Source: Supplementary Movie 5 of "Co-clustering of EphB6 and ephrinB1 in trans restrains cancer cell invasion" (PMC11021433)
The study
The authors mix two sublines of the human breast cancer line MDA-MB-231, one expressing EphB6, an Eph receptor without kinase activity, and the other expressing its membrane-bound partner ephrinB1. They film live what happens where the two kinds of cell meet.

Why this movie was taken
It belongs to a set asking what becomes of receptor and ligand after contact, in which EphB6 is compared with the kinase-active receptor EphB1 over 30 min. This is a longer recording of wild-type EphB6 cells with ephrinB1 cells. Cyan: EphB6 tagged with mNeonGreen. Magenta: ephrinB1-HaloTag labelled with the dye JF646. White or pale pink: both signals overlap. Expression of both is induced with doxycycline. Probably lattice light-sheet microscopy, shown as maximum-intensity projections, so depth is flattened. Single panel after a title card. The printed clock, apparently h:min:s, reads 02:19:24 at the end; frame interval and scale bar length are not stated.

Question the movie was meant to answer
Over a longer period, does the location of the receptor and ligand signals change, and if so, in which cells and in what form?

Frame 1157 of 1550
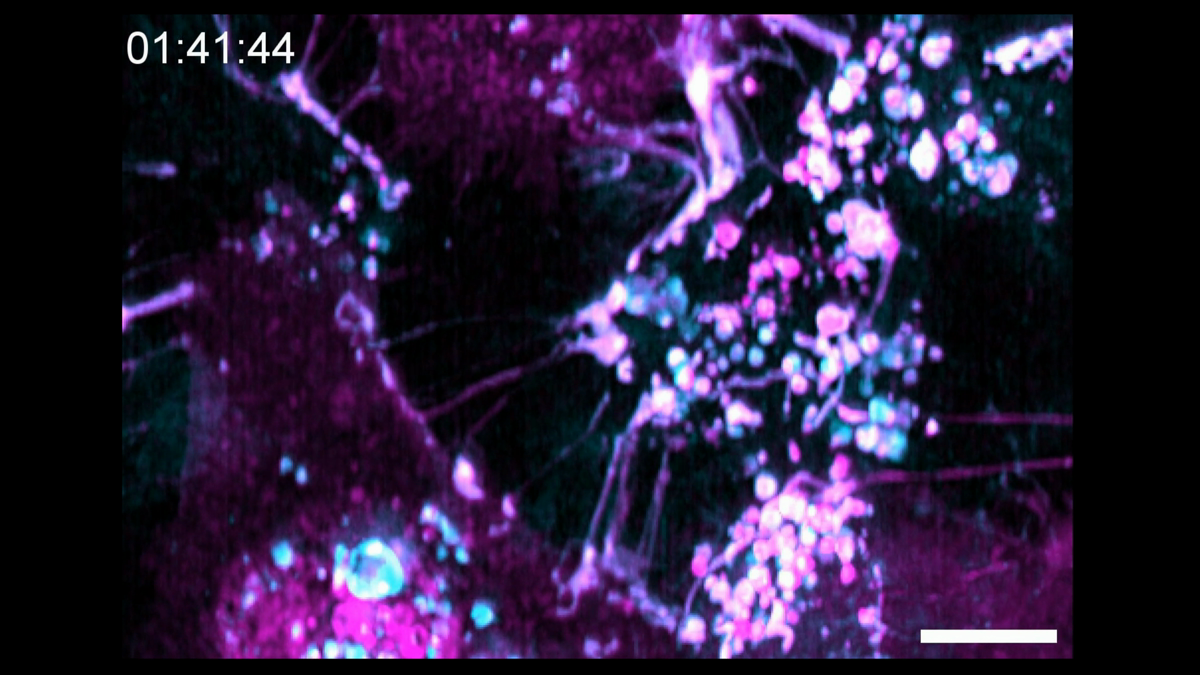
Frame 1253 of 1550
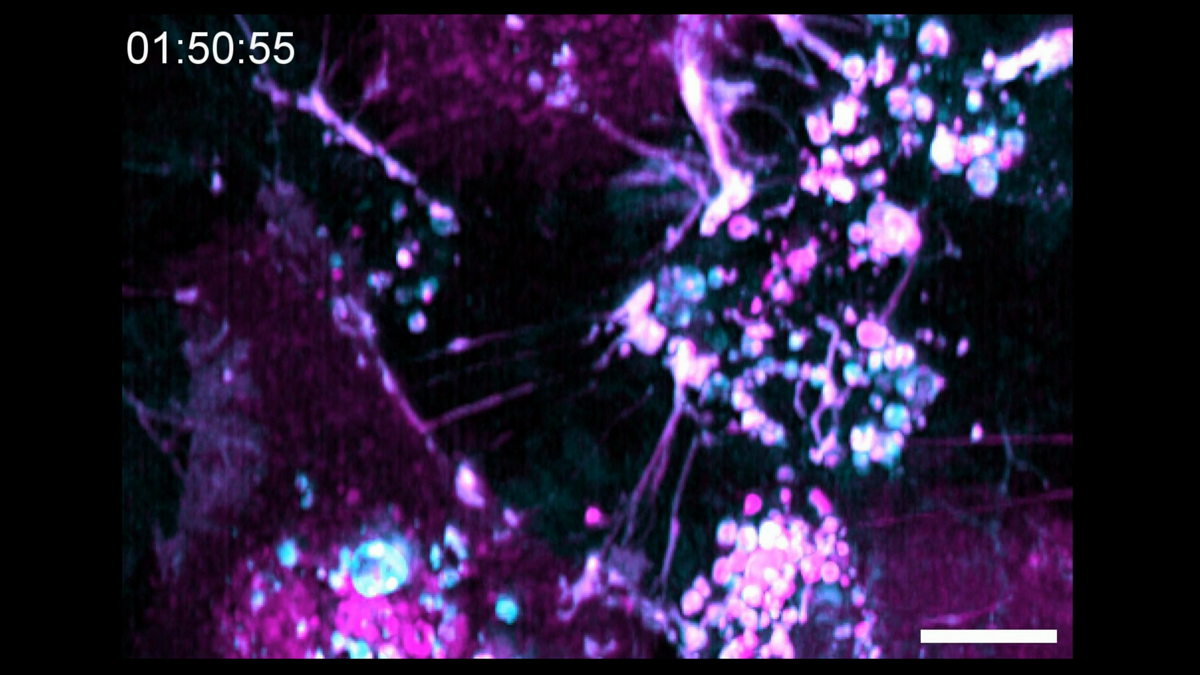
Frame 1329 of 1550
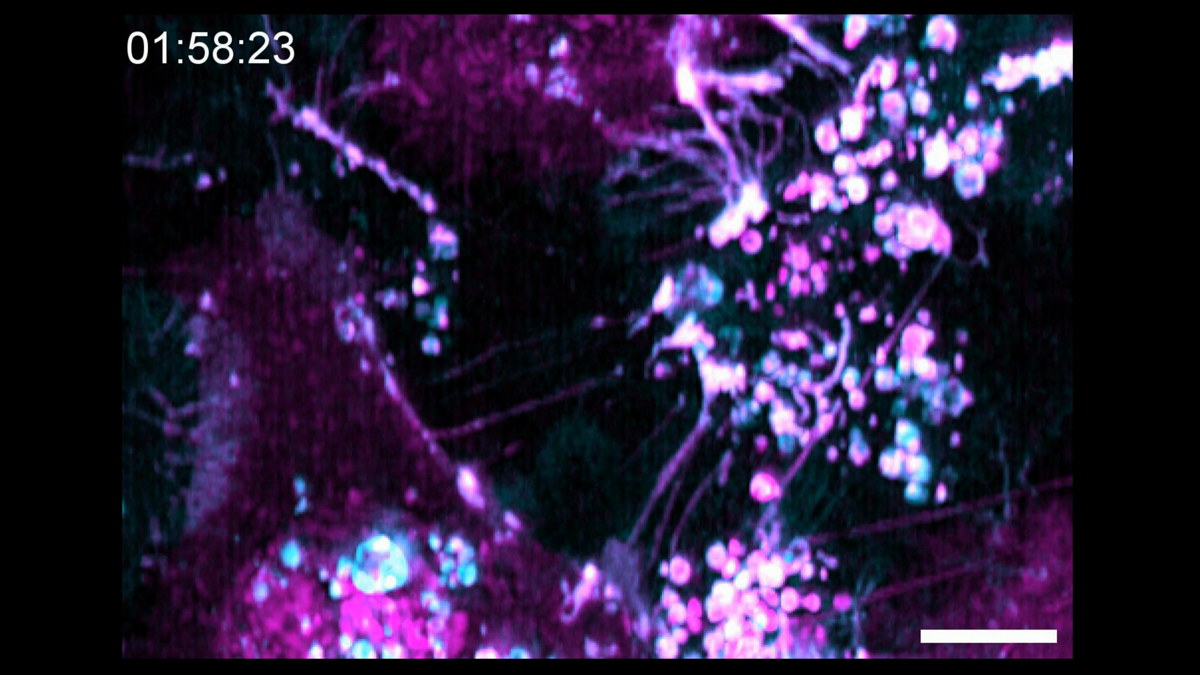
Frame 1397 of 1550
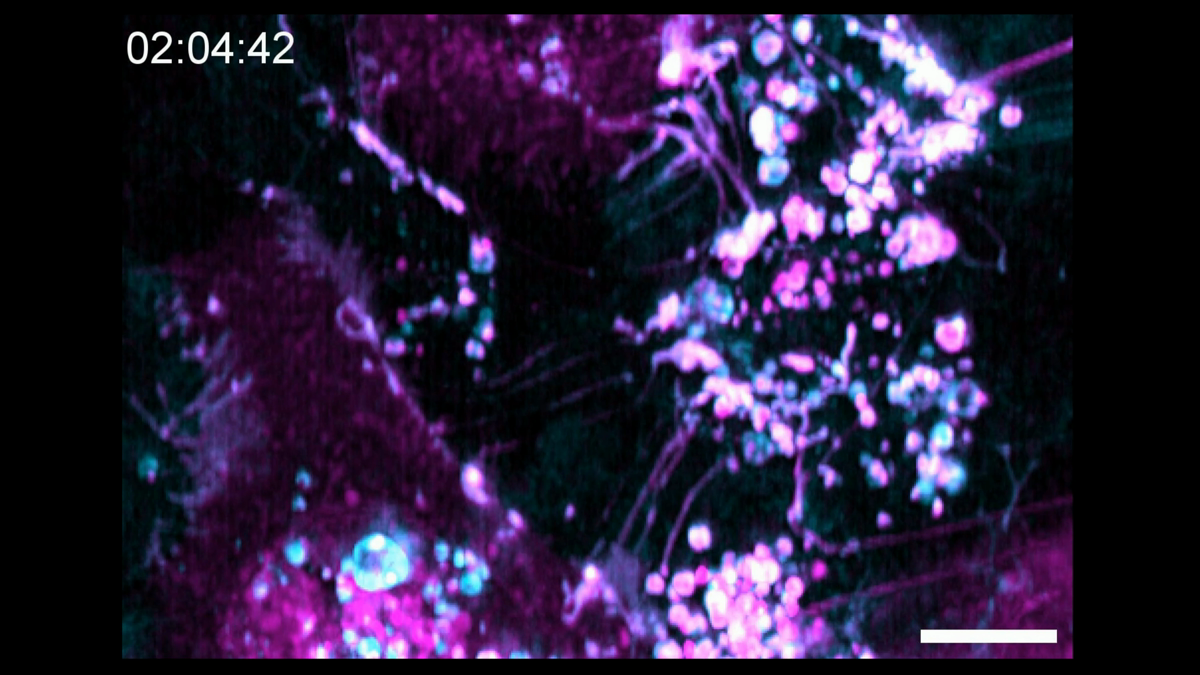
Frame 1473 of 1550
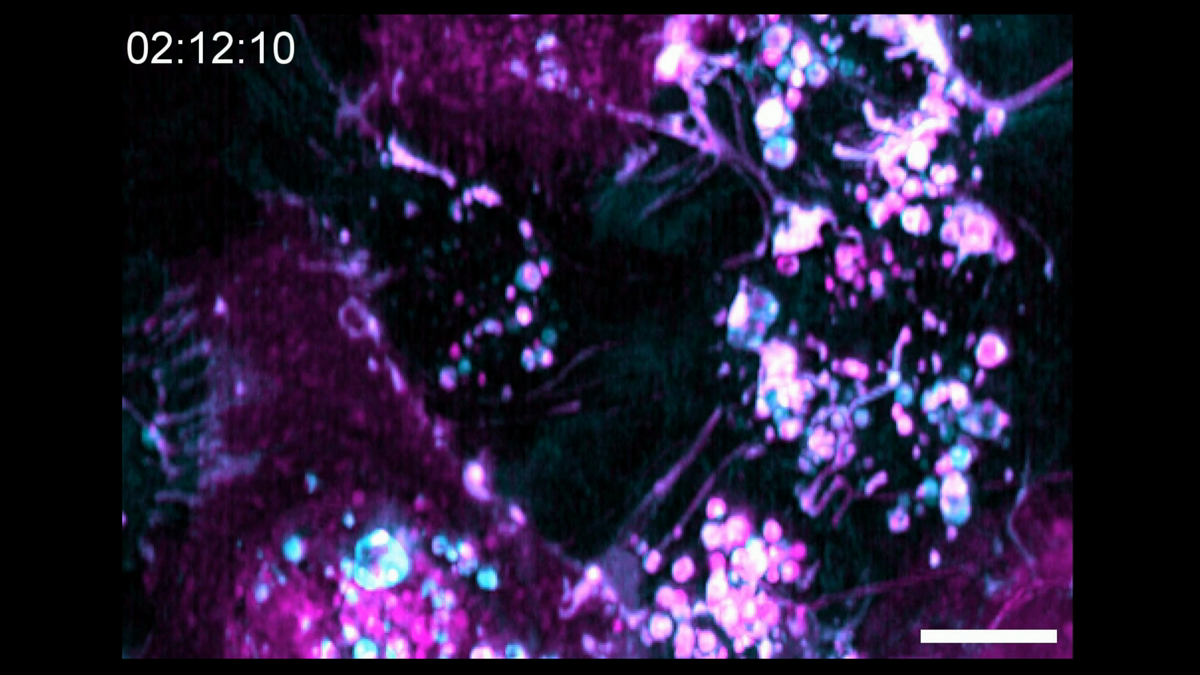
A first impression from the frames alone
An ephrinB1 lamella adjoins a vesicle-loaded EphB6 cell without an obvious new co-clustered patch. From about 1:37-1:41 a broad ephrinB1 lamella spreads next to the lower-right EphB6 pack and toward the central EphB6 cell, yet no broad dual-labelled patch or comb of spikes appears along this front. Over similar minutes, the left ephrinB1 cell's far side forms a co-labelled patch when dim EphB6 membrane reaches it. An inference is that EphB6 cells already loaded with dual-labelled bodies have little free surface receptor and are temporarily refractory, whereas a less engaged EphB6 cell still clusters. Being on different levels without touching is a strong alternative in a flattened projection.

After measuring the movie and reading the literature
Overlapping cells without visible new receptor–ligand clustering
In one place in one movie, a ligand cell's thin edge slides across a receptor cell packed with swallowed material and the two colours mostly overlap rather than build up, which a flattened picture of two stacked layers would also give, and nothing shows that the full cell has become unresponsive.

What would decide this could not be run: there are no unprojected volumes, no surface EphB6 label and no fresh-ligand test. The claim rests on one overlap on one loaded EphB6 cell, compared with one patch elsewhere.

The lamella is real. It reaches the lower-right pack at about frames 1070-1090 and continues across the pack's footprint as a lilac haze. Clustering should concentrate both proteins; a maximum-intensity projection of two separate sheets should leave each near its own value. Over about nine minutes ephrinB1 in the overlap was 1.07±0.15 times its level outside, and EphB6 1.22 times its earlier level. At the left ephrinB1 cell, where a patch is plain to the eye, the same measure gave 1.80 and 2.84. Enrichment on that scale is absent here (1 of 1).

Some measurements go the other way. A pure maximum predicts no EphB6 rise, yet it is 22%. Early ephrinB1 box ratios reach 1.34 and 1.16 while the lamella is still advancing. Green over the lamella farther right drifts from 8-9 to 16-18 by the end. Weak clustering is therefore not excluded.

The rest of the observation does not hold. A bright dual-labelled line stands on the pack's edge. It was there before the lamella came, tied by fibres to the same right-hand cell, and did not brighten. A small dual band leads the lamella at frames 1081-1111 and thin dual spikes lie along the front later. The front lacks a new broad patch, not co-clusters.

A refractory state is not supported. Dim EphB6 over the pack cell is two to three times that of bare membrane on the left, although thickness and vesicle haze confound this. In Supplementary Movie 4 one vesicle-bearing EphB6 cell, of a low-expressing line, extends a co-clustered tubule in about two minutes. Dual fibres also form near the loaded central cell here, but the owner of that membrane is unclear. Nor do we know that the left EphB6 cell was naive.

I judge overlap of separate or sparsely touching sheets most likely, about 60%; contact that seeds few or weak clusters about 20%; receptor depletion 8-10%. The cause is inferred throughout.

The paper cites this movie only for bulk internalisation and, in the text and Figs 1-3 that I read, does not relate vesicle load to later clustering. The nearest opened paper reads heterotypic contact as desensitising EphB2 cells to homotypic repulsion (PMC5550979), another receptor and response. What is left as new is one unproven null.

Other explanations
1) Loaded EphB6 cell lacks free surface receptor and is refractory (about 8-10%). Needed test, surface EphB6 label, not available. For: little enrichment over about 9 min beside a dense pack (1 of 1). Against: dim EphB6 over the pack cell before overlap (31-34) is two to three times bare membrane of the left EphB6 cell (11-16), though thickness, vesicle haze and internal receptor confound this; the pack edge keeps co-clusters; in Movie 4 a vesicle-bearing cell extends a co-clustered tubule to the ephrinB1 cell between 0:31 and 2:39. Thin dual fibres also form near the loaded central cell, frames 1105-1330, but whose membrane this is is uncertain. Whether the left EphB6 cell was naive is unknown. 
2) Real contact whose geometry seeds few clusters, or weak clustering below the measure (about 20%). For: 22% EphB6 rise; the paper finds clusters start at ephrinB1 protrusions (Fig. 3b, d). Against: the left broad patch enriches. 
3) Ephrin-side difference or brief contact (about 8%). Cannot be separated. 
4) Imaging fault or bleaching (about 2%): edge moves, and the left patch brightens over the same minutes.

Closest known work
Nearest opened: PMC5550979 (passages): EphB2 cells in mixed EphB2/ephrinB1 culture show weaker homotypic repulsion, which the authors read as desensitisation by heterotypic contact; kinase-inactive EphB2 behaves alike. Same: earlier ephrinB1 contact alters a later response. Differs: EphB2, repulsion, and heterotypic repulsion stayed strong. Left as new: only an unproven null at one EphB6 front. 
PMC11021433 (source, opened in part): same cells and proteins; no refractory state in passages read. 
PMC6781437 (opened, passages): EphB2/ephrinB1 clusters form on contact and are pinched into the responder; no loss of later clustering seen in passages. 
PMC3046958 (opened, passages): repeated attachment/detachment at an EphB/ephrinB boundary, i.e. renewed response. 
PMC5836524 (abstract from search; passages returned references only): EphB2-ephrinB1 trans-endocytosis.

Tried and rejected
Stitching seam at x=890: rejected, edge moves with the cell. Lilac haze under the pack as a new co-clustered patch: considered from raw colour and dual-pixel fractions, not upheld after comparing each channel with its single-cell value, though weak enrichment remains possible. Fine-scale R-G correlation as a contact test: rejected, high in bare EphB6 areas too. Rising dual-pixel counts at the right front after 1300: not used, vesicles move into the box. Falling dual-pixel counts in the central comb box, 5978 to 1544: against a simple count of new comb clusters there, but the cell retracts out of the box, so uninformative.

